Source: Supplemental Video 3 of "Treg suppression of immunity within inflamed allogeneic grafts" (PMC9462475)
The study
The authors use two-photon intravital microscopy in living, anaesthetised mice to study how regulatory T cells (Tregs) and effector T cells (Teffs) behave inside allogeneic pancreatic islets transplanted under the kidney capsule. Recipients are splenectomised LTβR-/- mice, which lack secondary lymphoid organs, so responses are confined to the graft.

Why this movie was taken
It is the Teff + Treg condition, to set beside a Teff-only movie; day 4 after cell transfer. Islets (BALB/c) were dye-stained before grafting; CD11c+ antigen-presenting cells (APCs) carry CD11c-YFP; Teffs are CFP+; Tregs are eGFP+; Evans blue marks vessel lumens. The first segment shows blood flow and vessels, the second the T cells (same clip played twice); the description of the third is cut off in our copy. Title cards are included. In the last frame, labels give islets cyan, APCs blue, Teff tracks red, Treg tracks green; colours in other segments may differ. Stacks about 50 µm deep were taken every 30 s for 30 min; segments restart the clock. Scale bar 50 µm.

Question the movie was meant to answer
Where are Tregs and Teffs in the graft, how do they move, and what do they contact?

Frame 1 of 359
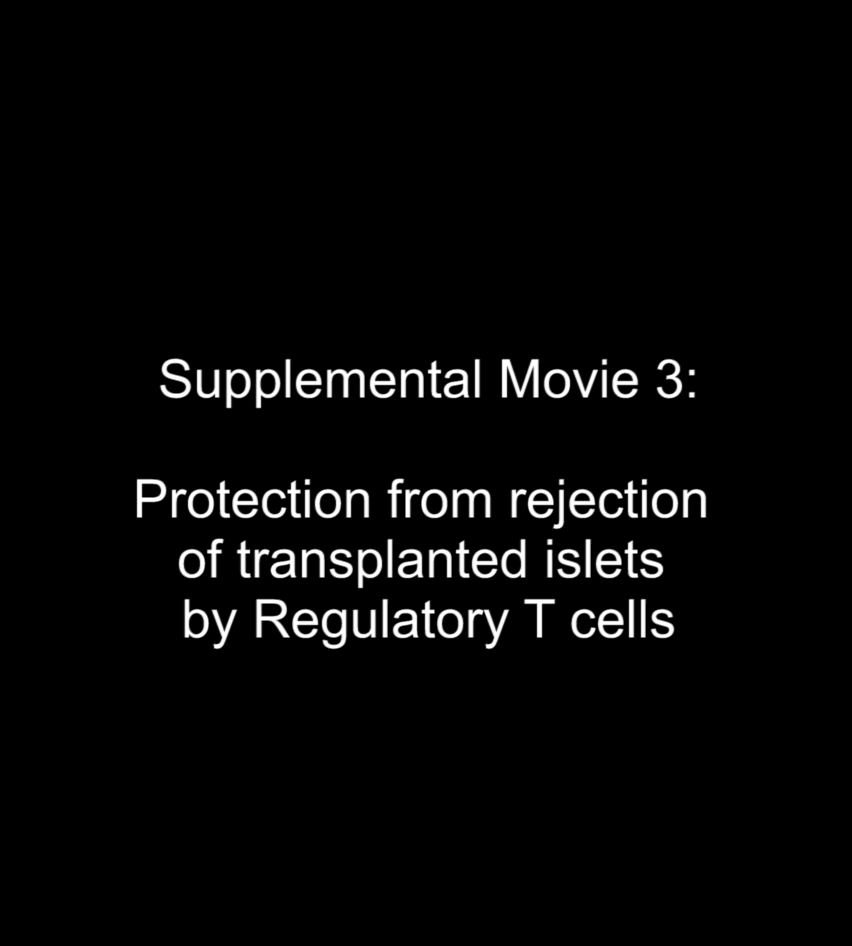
The system is an allogeneic islet graft under the kidney capsule, where BALB/c endocrine clusters depend on host blood flow and face host immunity. CD11c-YFP APCs can take up and display graft antigen. CFP+ Teffs that recognise it normally slow down, form lasting contacts, and then divide and injure islet cells. Because the splenectomised LTβR-/- host lacks lymph nodes and spleen, the T cell-APC encounters that would usually occur there should be confined largely to the graft.

eGFP+ Tregs oppose this response. In other settings they strip CD80/CD86 from APCs through CTLA-4, consume IL-2 and release inhibitory cytokines, and several of these actions need close contact. The experiment therefore asks where Tregs and Teffs sit relative to islets, vessels and APCs at day 4, how they move, and whom they touch. Evans blue, which binds plasma albumin, will show which vessels are perfused. If Tregs act by limiting APC access, Teffs would probably make shorter contacts and move more freely than in the Teff-only movie; suppression by soluble factors need not require Treg-Teff contact.

No tissue is visible yet: the opening card claims that Tregs protect the graft, but it is not evidence of protection, and the graft's present state remains unknown.

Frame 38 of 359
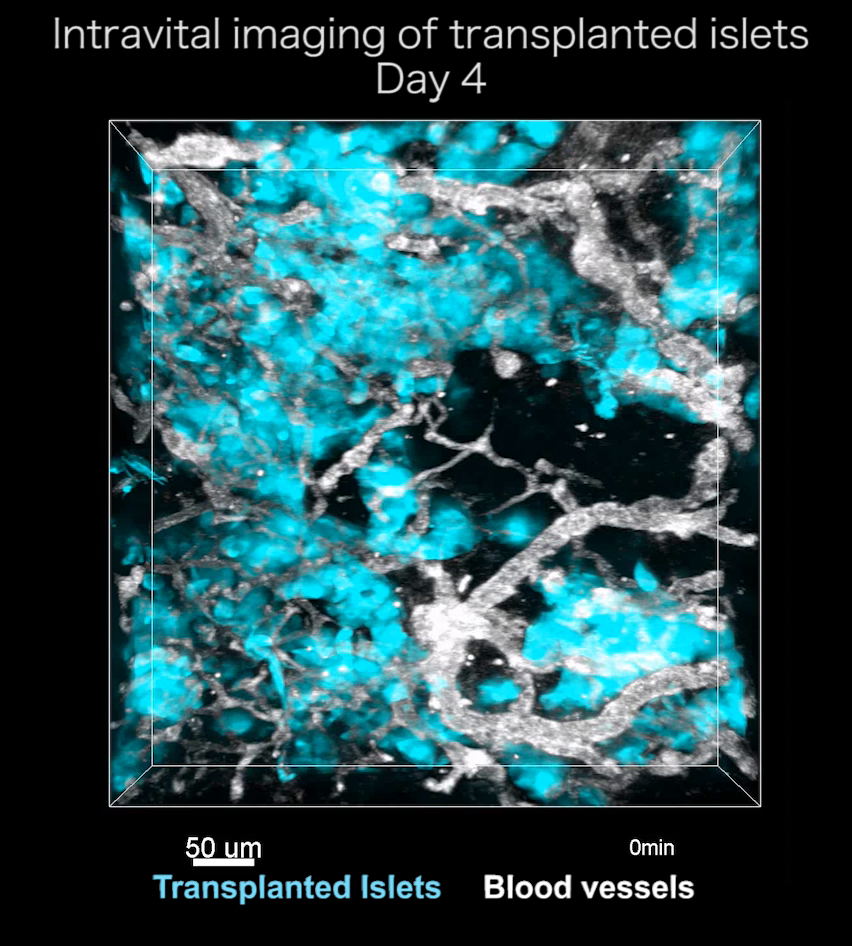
The graft has a blood supply. Evans blue fills a branching network that runs between and through the dye-stained islet tissue, so plasma, and potentially circulating T cells, can reach the donor cells. Isolation cuts islets off from their original circulation, so these vessels probably reflect host ingrowth, perhaps joined to surviving donor endothelium; lumen dye cannot tell the two apart. Broad trunks about 20-30 µm across skirt the islet clusters, while much finer branches thread among the islet cells and bridge a gap between clusters. The broad ones may be venules, a usual site of T cell exit, but their identity is not shown.

Sharp lumen edges argue against gross plasma leakage. Many islet cells remain packed together and keep their dye, so islet tissue persists, although dye retention does not prove viability or insulin secretion. The dark gap holds only scattered dye-bright specks a few micrometres across, and may otherwise contain unlabelled host cells or matrix. This is 0 min, with T cells and APCs not displayed, so neither flow nor protection can be judged yet.

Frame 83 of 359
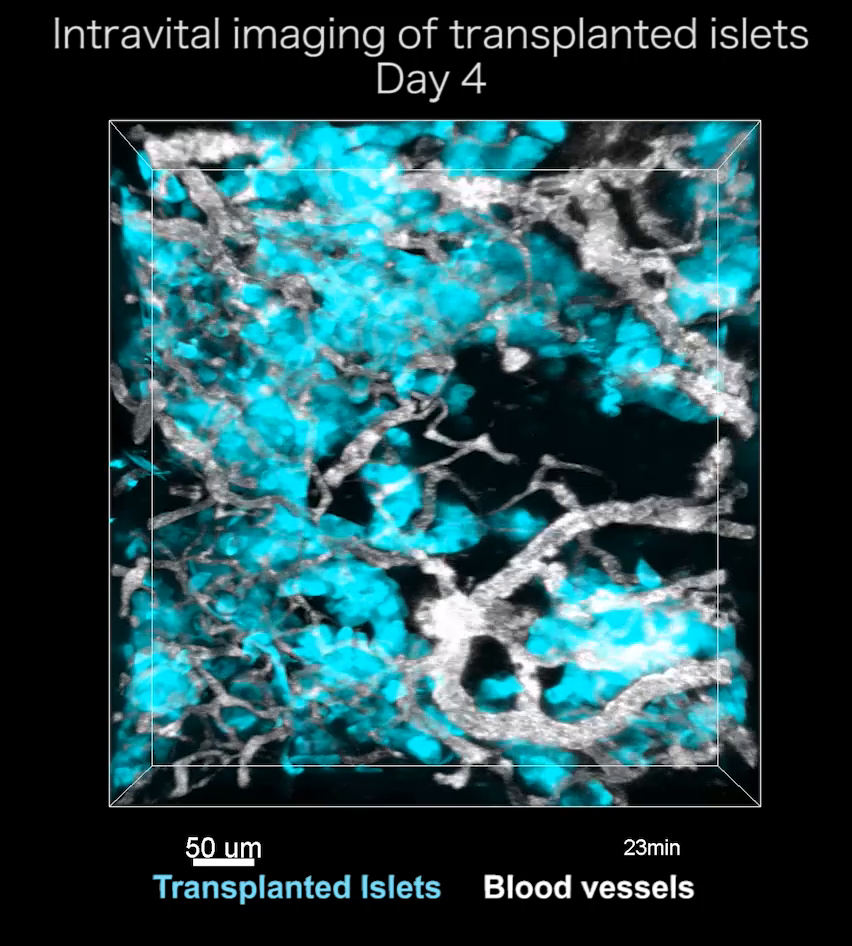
The graft's larger vessels stay open and dye-filled for 23 min, so the islets keep a stable plasma supply while immune cells act around them. The broad trunks and their junction hold their course and calibre, with no obvious constriction or sprouting. Their grainy lumen texture changes between stacks, as expected if unlabelled blood cells displace dyed plasma, but 30 s sampling is too slow to show flow direction or speed.

The unlabelled gap does not fill with Evans blue, which supports the earlier reading that the vessels are not leaking grossly. The dye-bright specks in it fade within about the first 8 min; they may be dye-laden phagocytes or debris leaving the imaged depth. One fine bridge across the gap stays continuous until about 18 min, then thins and has lost signal along a short stretch by 23 min. That capillary may have been briefly plugged or underfilled, but finer vessels elsewhere have also become clearer, so slow tissue drift in depth is at least as likely.

Islet clusters keep their arrangement, with no wholesale loss of dyed cells. Half an hour is too short to judge protection, and T cells are still not shown.

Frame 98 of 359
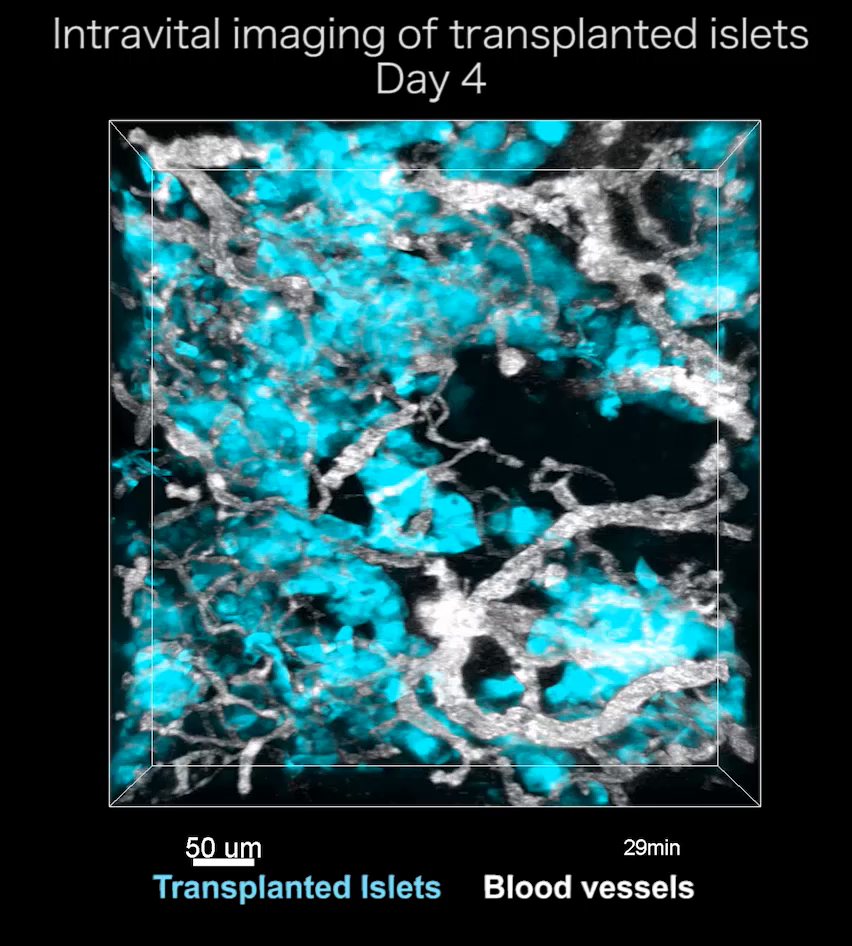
The graft stays perfused to the end of this half-hour recording. The broad trunks and their junction keep their course and calibre, and the unlabelled gap stays almost free of Evans blue, so the vessel walls still hold plasma.

The main gradual change is that, from about 24 to 29 min, a vessel along the gap's margin, beside the large trunk, gains Evans blue signal. A branch that was poorly filled may have received more plasma. However, islet cells beside it fade while a small islet cluster across the gap looks fuller, and a filling vessel would not change donor-cell dye. Slow tissue drift in depth, probably from breathing or settling of the kidney, explains both better.

The break in the fine capillary bridge widens: dye in the missing stretch falls by more than half after about 23 min, while the branches on either side keep theirs. Brief plugging is now less likely. Longer-lasting local loss of filling, perhaps a persistent plug or early pruning, is possible, as is this thin vessel tilting out of the imaged depth. None of this shows immune injury or protection, because T cells and APCs are still not displayed.

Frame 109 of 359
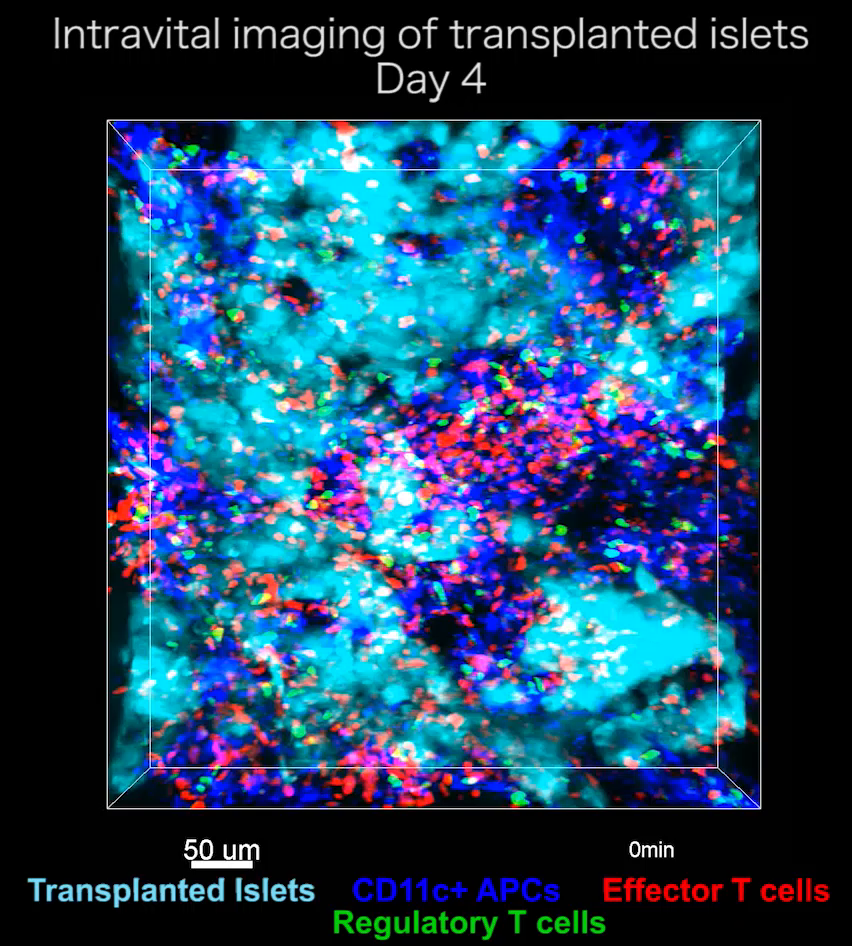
The immune response in this graft is densest between the islets, but it also overlies them. The recording restarts at 0 min with T cells and APCs displayed, so their appearance is not new infiltration. The gap, which I had guessed held unlabelled cells or matrix, is packed with CD11c-YFP APCs and crowded with Teffs, which cover about 30% of its central part, roughly twice the field average. This is probably where Teffs find antigen without lymph nodes or spleen. Still, islets fill about half the view and roughly half the Teff signal overlies them, although the large islet beside the vessel junction has a sparsely occupied part.

Two APC-poor voids match the broad vessel junction and trunk: APC signal is low over these lumens and highest about 5-15 µm outside them, so the infiltrate there is probably largely perivascular. In NOD mouse islets, perivascular CD11c+ cells lie close to entering T cells, and CD11c+ cells are needed for T cell entry (PMC6365440).

Tregs are fewer and scattered, but they share this APC-rich zone, as local control of APCs or Teffs would require. Overlaps suggest proximity; projection through about 50 µm cannot prove contact or entry into islet tissue. One time point says nothing about motility or suppression.

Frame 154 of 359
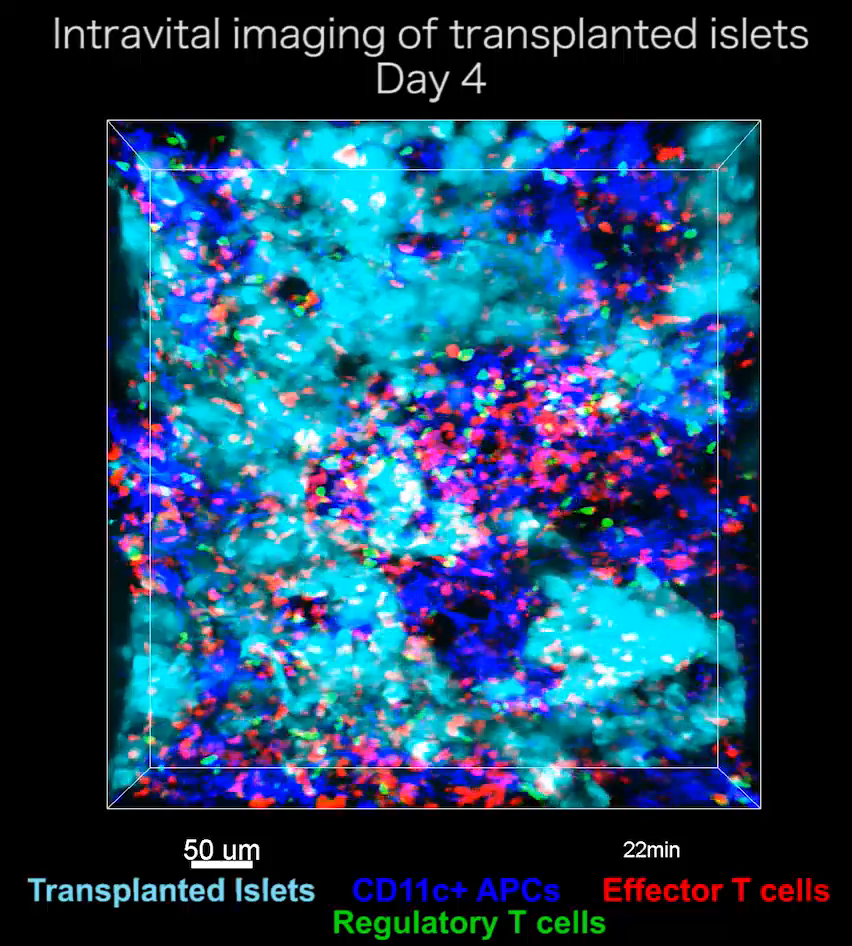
Teffs and Tregs keep rearranging within a stable APC and islet scaffold. Both T cell patterns change substantially within a minute or two and keep little of their starting arrangement by 4 min, whereas islet outlines hold throughout and APC territories change much less. This is what many crawling T cells would produce, rather than cells locked onto one APC. Crowding still prevents most individuals from being followed, so contact durations remain unknown.

The central APC-rich zone stays crowded, with steady Teff cover of about 30%, probably through continuing antigen or chemokine cues. By contrast, the APC pocket beside the large islet and vessel junction keeps its Teffs until about 12 min, then loses roughly half of its Teff cover by about 20 min although APCs remain. Teff cover in the whole field stays constant, so CFP fading is an unlikely cause. Teffs may have moved away; depth drift remains possible, because the APC-rich area near the graft's upper edge also thins slightly.

Tregs remain scattered. Several repeatedly overlap Teffs in the small APC pocket beside the central islet until 19 min, which permits local control but does not prove contact or suppression.

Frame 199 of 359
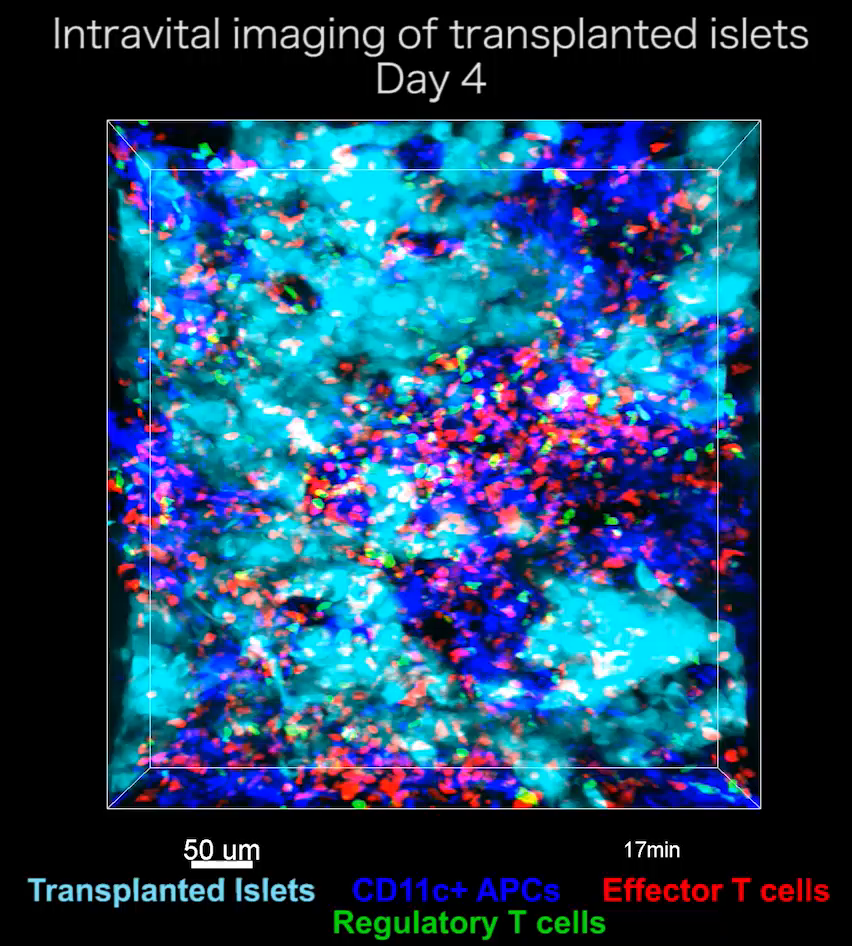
The graft has not been repopulated by T cells: the clip ends at 27 min and replays, so the Teffs that seem to return to the APC pocket beside the large islet and vessel junction are the same cells seen earlier. The replay confirms that the pocket's Teffs hold until about 12 min, thin over the next 8 min or so, and then stay sparse to the end of the first play with a slight recovery. Teffs stay dense in the central APC zone, so CFP fading is an unlikely cause; local exit or depth drift remain possible.

Tregs differ in motility. At the APC-poor void along the large trunk, one Treg can be followed through every stack and stays within about 15 µm for the whole 27 min, while the surrounding T cell pattern changes many times over. It is in effect arrested, and it lies over the vessel's course, so it may sit on the vessel wall or adhere inside the lumen. Teffs overlap it for only minutes at a time. Late in the first play a second Treg crawls toward it at roughly 5 µm/min. Treg-Teff overlaps also cluster along the central islet's lower margin from 9 to 17 min, but their positions shift, suggesting repeated encounters rather than one lasting contact.

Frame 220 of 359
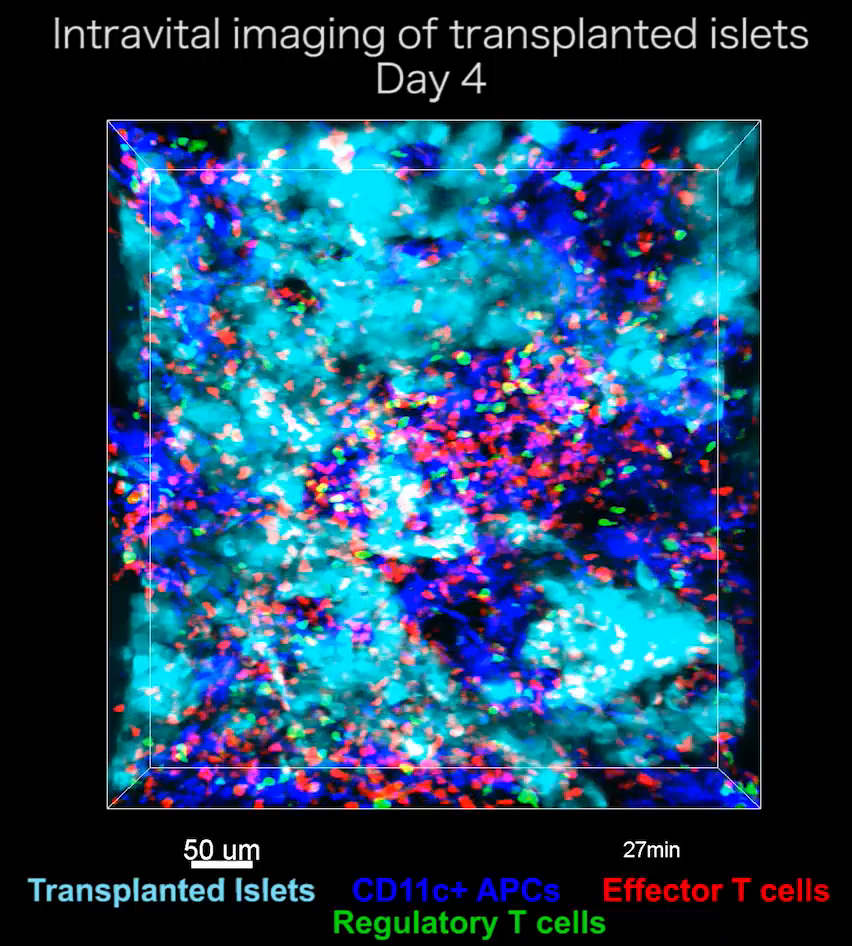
Late in this clip the Teffs hold their pattern of use rather than shifting from APCs to graft cells. From about 22 to 27 min more separate Teff signals seem to overlie the large islet, mostly on the half facing the APC pocket, but their number and cover only return to levels seen earlier in the clip. The pocket, which had already thinned by 20 min, does not lose more Teffs over these minutes and recovers slightly. The central islet's dye also brightens, much as the small cluster across the gap did late in the vessel segment, so depth drift bringing islet-associated Teffs into view could explain the rise. The large islet keeps its outline; killing is not visible.

The Treg held over the large trunk stays put to the end, while a second Treg moves more than 40 µm between about 18 and 27 min and passes within some 10 µm of it without stopping. Held and crawling Tregs thus coexist beside one vessel, where local APC or vessel-wall cues could retain one cell but not the next. Other Tregs remain scattered among Teffs in the still-crowded central APC zone.

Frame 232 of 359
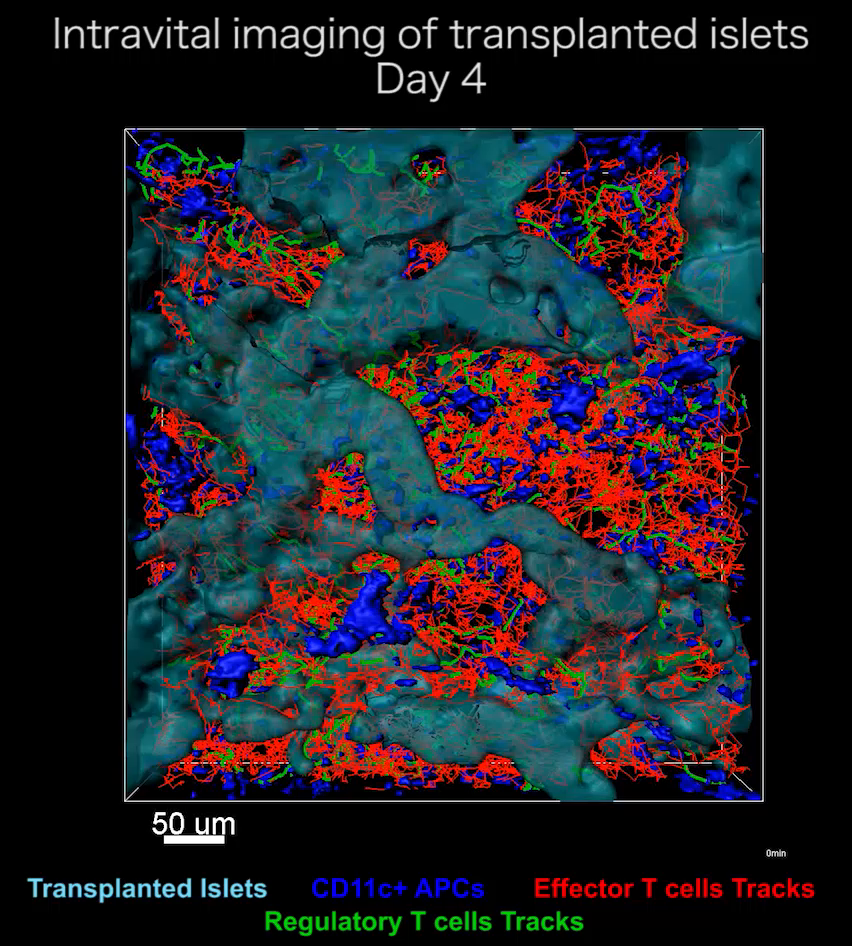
Teffs and Tregs both patrol the APC-containing spaces between islets, which supports my earlier inference that many T cells crawl. The clip held at 27 min, then restarted as a reconstruction with paths already drawn at 0 min, so track density reflects accumulated movement, not a sudden influx. Teff paths form a dense, kinked mesh through the central APC zone, as repeated local searching would produce. Fewer Treg paths run through the same mesh. Several Tregs in the upper pockets travelled about 50 µm or more, whereas many central Treg paths are short, perhaps because of local APC or Teff encounters, although broken tracking could shorten them too.

Fainter paths show through the translucent islet surfaces, so some T cells passed inside or beneath islets. The surfaces dim whatever lies behind them, so this view understates the Teff signal that overlay islets in the clip. Crossing paths need not be simultaneous, so contact remains unproven. Dense paths also cross the pocket beside the large islet and vessel junction, so its mid-clip thinning does not mean Teffs avoided it.

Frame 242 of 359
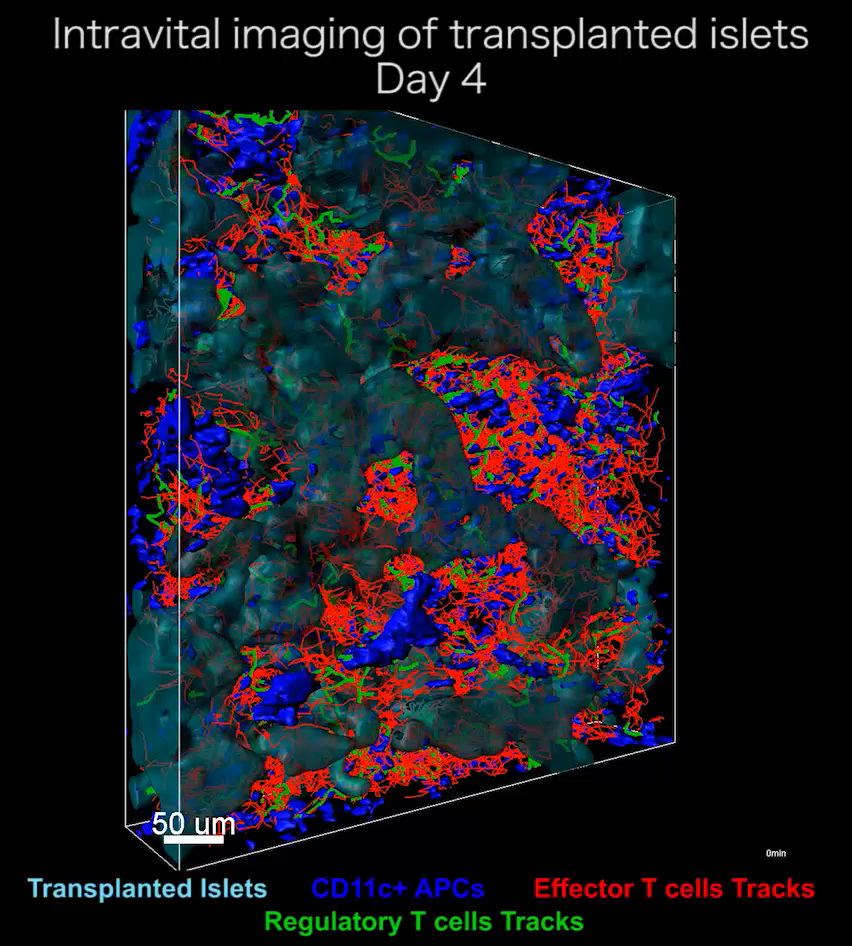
The T cells and APCs did not move here: the clock stays at 0 min while the reconstruction turns, so this interval adds depth rather than time. Seen obliquely, Teff paths still fill the spaces between islets, and short Treg paths remain threaded among them. The two populations therefore probably share the same three-dimensional niche, which weakens the worry that their overlap was only projection. Shared space would let Tregs reach the same APCs as Teffs, though paths from different minutes still cannot prove contact.

The APC pocket at the graft's side margin looks larger from this angle, suggesting that APCs line the islet walls in depth and give T cells more surface to search than the face-on view implied. Faint paths still show through the islet beside the lower APC pocket. Some T cells may lie within it, but its translucent surface does not yet separate entry from passage behind it.

